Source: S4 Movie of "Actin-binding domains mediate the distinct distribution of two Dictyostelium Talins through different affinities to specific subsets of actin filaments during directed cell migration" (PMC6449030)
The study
Dictyostelium amoebae have two talins, talin A and talin B, which are large proteins that link the actin cytoskeleton to the membrane. The authors express GFP fusions of whole talins and of pieces of their C-terminal actin-binding regions, and compare where each goes in migrating cells.

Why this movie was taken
The C-terminal region of talin B has an I/LWEQ domain, a short proline-rich region (PRR) and a villin headpiece (VHP) domain. Here the PRR and VHP are expressed without the I/LWEQ domain, as GFP-PRR-VHP, from the constitutive actin 15 promoter in talin B-null cells. The cells are starved and migrating in aggregation streams. Single grey-scale panel: brightness is GFP-PRR-VHP fluorescence, by confocal microscopy. One frame every 5 s; the printed clock (min:s) runs from 00:00 to 01:05. Scale bar 20 µm. The direction of migration is not marked in the frames.

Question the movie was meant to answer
Where in migrating, streaming cells is the GFP-PRR-VHP fragment found, and does its distribution change as the cells move?

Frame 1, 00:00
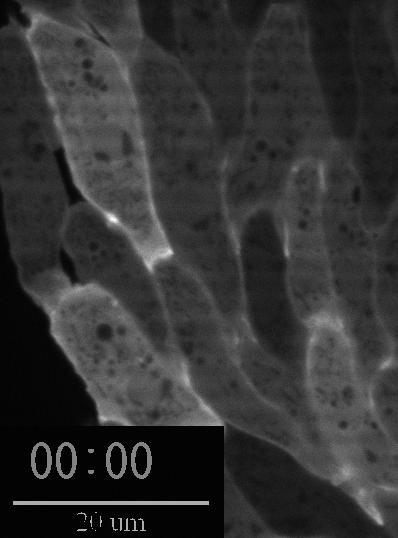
These are starved Dictyostelium amoebae, elongated and packed into a stream. Such cells are known to relay cAMP and follow it head to tail, with actin polymerising into protrusions at the front while myosin II contracts the cortex at the sides and rear. Talins link that cortex to the membrane. Here the cells lack talin B and carry only its PRR-VHP end; villin headpieces in other proteins can bind F-actin, so the test is whether this piece, without I/LWEQ, finds a particular part of the cortex.

At this moment the fragment is in two pools. Much of it fills the cytoplasm, excluded from dark round vacuoles, and some is enriched along the cortex. The cortical pool is uneven: one strongly expressing cell has an intense band across its narrow end and a spot on its flank, while another has a broader, softer cap beneath its rounded end. Expression differs between neighbours, so enrichment is best judged within each cell. Where cells touch, two cortices may add together and exaggerate the signal.

The narrow ends may be retracting rears and the rounded caps advancing fronts, but a still frame cannot establish polarity; movement must show which end leads.

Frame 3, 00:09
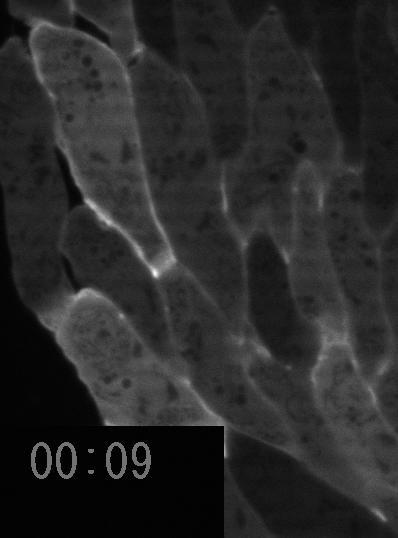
The cells are travelling down the stream with their narrow ends leading. The strongly expressing cell moves its banded tip forward by nearly 1 µm while its broad end follows, and other cells shift by different amounts, up to roughly 2 µm, which argues against simple stage drift. This reverses my tentative polarity: the narrow ends are probably fronts and the rounded ends rears.

GFP-PRR-VHP therefore stays concentrated at the leading tip as it advances, although its band becomes softer with a bright corner. The dim cell at the stream's edge also keeps a labelled zone where its front meets the rear of the cell ahead, but this zone narrows from about 4 to 3 µm as the front moves up. The fragment probably recognises F-actin or a partner renewed at the front.

Fronts are not its only site. The flank spot becomes a streak, and the rounded rear of the bright cell ahead of that dim cell sharpens from a soft cap into a bright patch, reaching about twice its own cytoplasm. The follower's zone shrinks as the patch brightens, and part of the patch lies beside a small open gap, so overlap is unlikely to be its main source. Rears can evidently carry the fragment too, although sharper focus may add to the rise.

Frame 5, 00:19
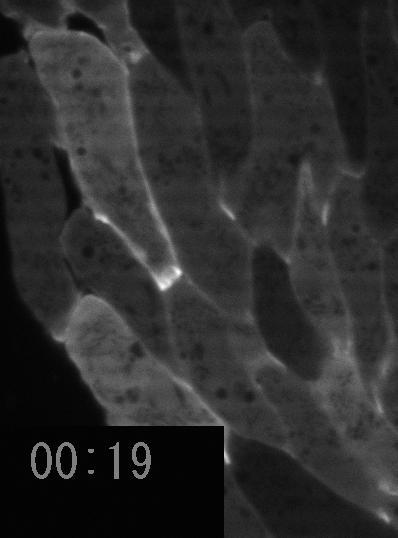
The streaming cells keep moving narrow end first, and GFP-PRR-VHP follows their fronts while its hold on the rears weakens. In the strongly expressing cell, the fragment builds up over 10 s from a soft band with one bright corner into a bright wedge filling the tip, where it reaches nearly four times the cell's own cytoplasmic level, as that tip advances about 1.5 µm. Because the cell's rear rim fades meanwhile, the gain is local, probably recruitment to newly assembled actin at the front, although a small focus shift could contribute.

The rounded rear of the leading bright cell also loses its patch, and the dim follower's hazy front narrows to a small bright point. The two do not fade in step, since the patch first brightened while that front was already shrinking. The patch was therefore probably the rear's own transient cortical label, not simply two overlapping cells.

Rears are not empty, however: one cell beside the darkest cell draws its rounded rear into a narrow, moderately labelled point, where converging cortices may add together. Short streaks also persist along cell sides, so the fragment favours fronts without being confined to them.

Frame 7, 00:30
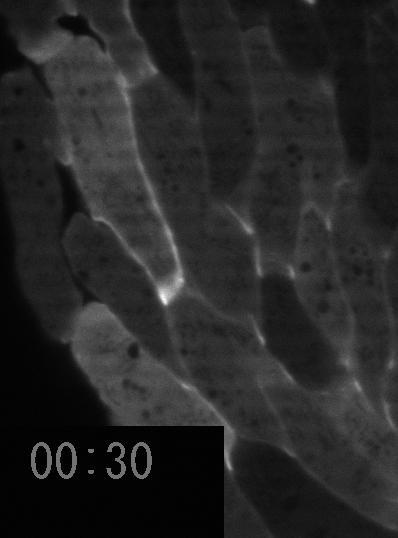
The streaming cells advance in linked pairs: as one draws in its rear, the follower's front takes the space, and GFP-PRR-VHP marks mainly the follower's side. Behind the strongly expressing cell, whose rear narrows, a follower pushes in a broad front rimmed by a crescent of fragment. Part of that crescent faces an open gap, so overlap cannot explain it all. A second front broadens along the flank, and another, with bright corners, fills in behind the darkest cell.

The pointed rear noted at 00:19 holds its place for about 5 s while its point thins and dims, then retracts about 4 µm in the next 5 s, between two and three times as far as the bright tip advances all interval. It ends blunt with a weak rim, which supports converging cortices as part of its earlier signal. The snap suggests released adhesion under myosin II tension, though neither is imaged.

The strong cell's tip moves on about 1.5 µm, keeping its wedge. The streak on one flank fades to a thin rim, while the opposite long side, pressed against neighbours, keeps a steady line at nearly twice the cytoplasmic level. Lateral label is therefore transient in some places and stable in others.

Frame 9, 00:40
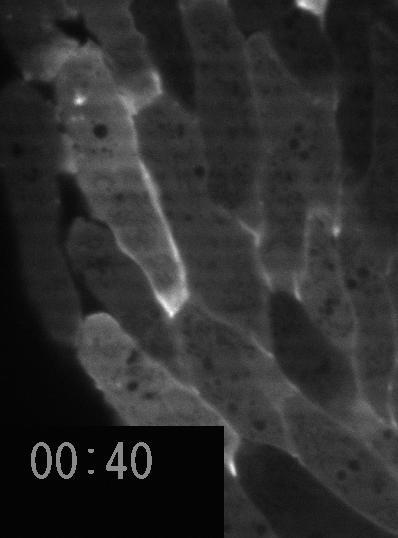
The cells keep advancing in file, and GFP-PRR-VHP stays with most of their fronts. The strongly expressing cell moves its tip forward by roughly 1.3 µm, and the wedge becomes a V lining both sides of the point, probably as cortical actin is rebuilt there. Another bright front edges into view at the upstream end of the stream, and the front beside this cell's narrowing rear pushes out with strongly labelled edges. Behind the darkest cell, the follower moves up with label mainly at its corners.

The dim cell at the stream's edge is an exception: it still follows the rear ahead, yet little label remains at its front by 00:35. That cell may be moving without a strongly labelled front, or the fading image at this edge may hide it.

The strong cell's long side facing its neighbours stays labelled, and its line thickens a little, although contact may add signal. Inside the narrowing rear of the same cell, bright spots and a large vacuole appear only now, perhaps endocytic structures. They and the thicker line appear within one 5 s step, so a shift in the optical plane could explain them all. The leading bright cell's rear advances with only a weak rim.

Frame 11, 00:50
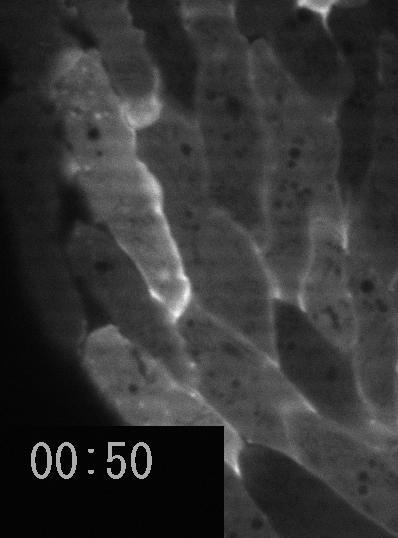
Fronts keep changing shape as they advance, and GFP-PRR-VHP follows each new outline, as expected if it binds cortex that is continually rebuilt. Beside the strongly expressing cell's rear, the follower's angular front rounds into a forward-bulging lobe. Its label passes from separate edges, through a crescent at 00:45, to a broad cap.

The strong cell's tip gains about 0.5 µm by 00:45 and then stops, while its V widens into shoulders. The fragment lines the swollen side and marks the opposite shoulder. Farther back, just ahead of that neighbour's lobe, the smooth labelled flank bulges outward and its line becomes uneven. This may be a small lateral protrusion, or cortex deformed as the neighbour pushes past; either way, side label also remodels within seconds.

High expression is not required for front label, since the weakly expressing followers behind the darkest cell keep bright corners as they move up. A dim cell wedged beneath the strong tip keeps the hazy margin it already had, and a single bright point appears on it.

The leading bright cell's rear moves forward and flattens with only a weak rim. In the strong cell's rear, the vacuole persists but the bright spots scatter into fainter ones; these could be moving vesicles.

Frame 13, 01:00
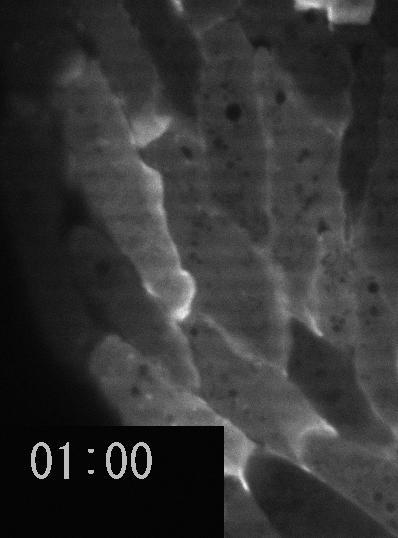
A follower in the lower stream fits its front around the rounded rear of the cell ahead, and GFP-PRR-VHP gathers along this cup. Over 10 s a faint boundary becomes a hazy band, then a sharp concave crescent with bright corners, while the arm beside the darkest cell slides about 2–3 µm past the obstacle. The haze fades back into the follower, so the label is probably mostly its own, perhaps recruited to actin in two protrusions that advance around the obstacle. The leading bright cell does something similar, its labelled prong squeezing between the cells ahead.

The strong cell's tip barely advances but bulges sideways; the fragment lines the bulge and concentrates at the tip. Its flank swelling grows outward by almost another micrometre. Directly behind that swelling, the neighbour's front advances about 1.5 µm along the strong cell's side, turning from a rounded lobe into a labelled wedge with one corner flared away. The swelling may therefore be partly a response to this neighbour.

The bright point in the dim cell is gone by 00:55, but its hazy margin persists and sharpens to a line by 01:00, so that cell does carry some label there. The strong cell's vacuole and spots also vanish as the image softens, favouring a focal shift over vesicle movement.

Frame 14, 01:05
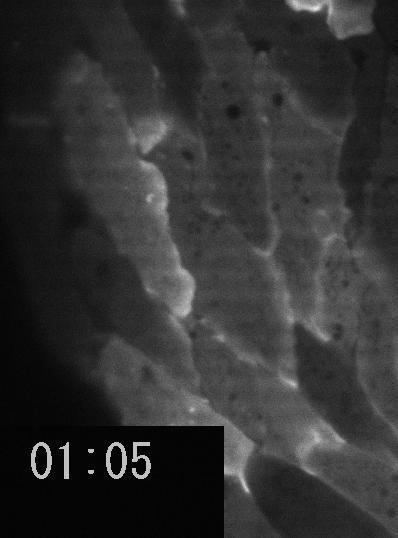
The active fronts keep GFP-PRR-VHP, while the stalled one loses its sharp rim. The strong cell's tip stops and may slip back slightly, and its rim softens into a hazy lobe. Actin assembly there may have paused, but this side of the stream has been losing focus, which could explain much of the softening. Its flank swelling bulges further and gains bright spots just inside the edge, perhaps folded cortex or an endocytic cup. These stay crisp enough that the focus loss is not complete.

Elsewhere fronts do advance. The brightest cell at the upstream end pushes a broad, brightly rimmed lobe about 1.5 µm forward between dimmer cells, and the cell behind the darkest one moves up as its neighbour gains a sharply labelled corner beside it. In the lower follower, the crescent breaks into uneven patches as one arm slides on past the rounded rear ahead.

Across the 65 s, the fragment without I/LWEQ is found mainly at fronts, with weaker side and contact label, occasional brief label at a rear, and a substantial cytoplasmic pool. Its position shifts within seconds, consistent with binding to newly built actin, which is not imaged here.

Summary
Streaming amoebae advance narrow end first and in file, each follower's front taking space left by a retracting rear. GFP-PRR-VHP fills the cytoplasm and is also enriched on the cortex, mainly at fronts. In the strongly expressing cell, the tip advances about 5 µm by 00:40, while its label changes from a band (00:00) to a wedge (00:19) and then a V (00:40). After 00:45 the tip stalls and bulges sideways, and by 01:05 its sharp rim has become a hazy lobe, partly through defocus, while the swollen flank carries label. Other fronts gather the fragment as they remodel: the one beside this cell's rear forms a cap at 00:50, and a lower follower makes a cup around the rear ahead by 01:00, broken into patches by 01:05. Rears mostly keep weak rims, although the leading bright cell's rear carries a patch at 00:04–00:09, and the dim cell at the stream's edge loses most of its front label by 00:35. In other work, Arp2/3-driven actin assembly projects such fronts and a myosin II-dependent cortex retracts rears (PMC8855053). The fragment probably binds newly built cortical actin, but actin is not imaged. Late defocus at the stream's edge weakens intensity comparisons there.

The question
GFP-PRR-VHP is found in the cytoplasm and on the cortex, most strongly at leading fronts, with weaker label along sides and contacts and little at most rears. Its distribution does change: the label follows each front's new outline within 5–10 s and appears on lateral bulges. The movie answers location fairly clearly (00:19, 00:40, 00:50) and the change with movement partly. Contacts can add two cortices together, expression varies, and focus shifts. The front crescent facing a gap at 00:30 is the best evidence against overlap alone, and a tip at nearly four times its own cytoplasm is hard to explain by soluble GFP. The companion movies help: full-length talin B and I/LWEQ-PRR-VHP also mark fronts over a cytoplasmic pool, whereas I/LWEQ alone outlines the whole cortex with little cytoplasmic signal and is brightest at trailing ends. PRR-VHP thus appears sufficient for front enrichment, and probably steers the longer fragment away from the rear. These are single movies of different cells; GFP alone, and PRR and VHP tested separately, are still needed.

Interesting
1. The strong cell's flank swells (00:50–01:05) as its tip stalls, after a slight thickening of its side label at 00:40. The cortex there may be starting a second front that competes with the first, or it may be deformed by the neighbour whose labelled wedge advances about 1.5 µm just behind the swelling. Confidence is low, from one cell, and the early thickening coincides with a possible focal shift; image the fragment with F-actin and PI3K-product reporters in many cells, in optical stacks, with and without a neighbour beside the flank.

2. A follower's front cups the rear ahead, with label along the concave edge (01:00), then breaks into patches as one arm slides past (01:05). Contact may recruit actin locally, or the front may simply mould itself to an obstacle. The shape change is clear, its cause uncertain; mix labelled with unlabelled cells, and test adhesion mutants and inert obstacles.

3. A pointed rear holds for about 5 s while thinning, then snaps about 4 µm forward by 00:30, ending blunt with a weak rim. This could be adhesion release under tension. Confidence is moderate for the retraction, low for the mechanism; image myosin II and substrate contact (TIRF), and inhibit contraction.

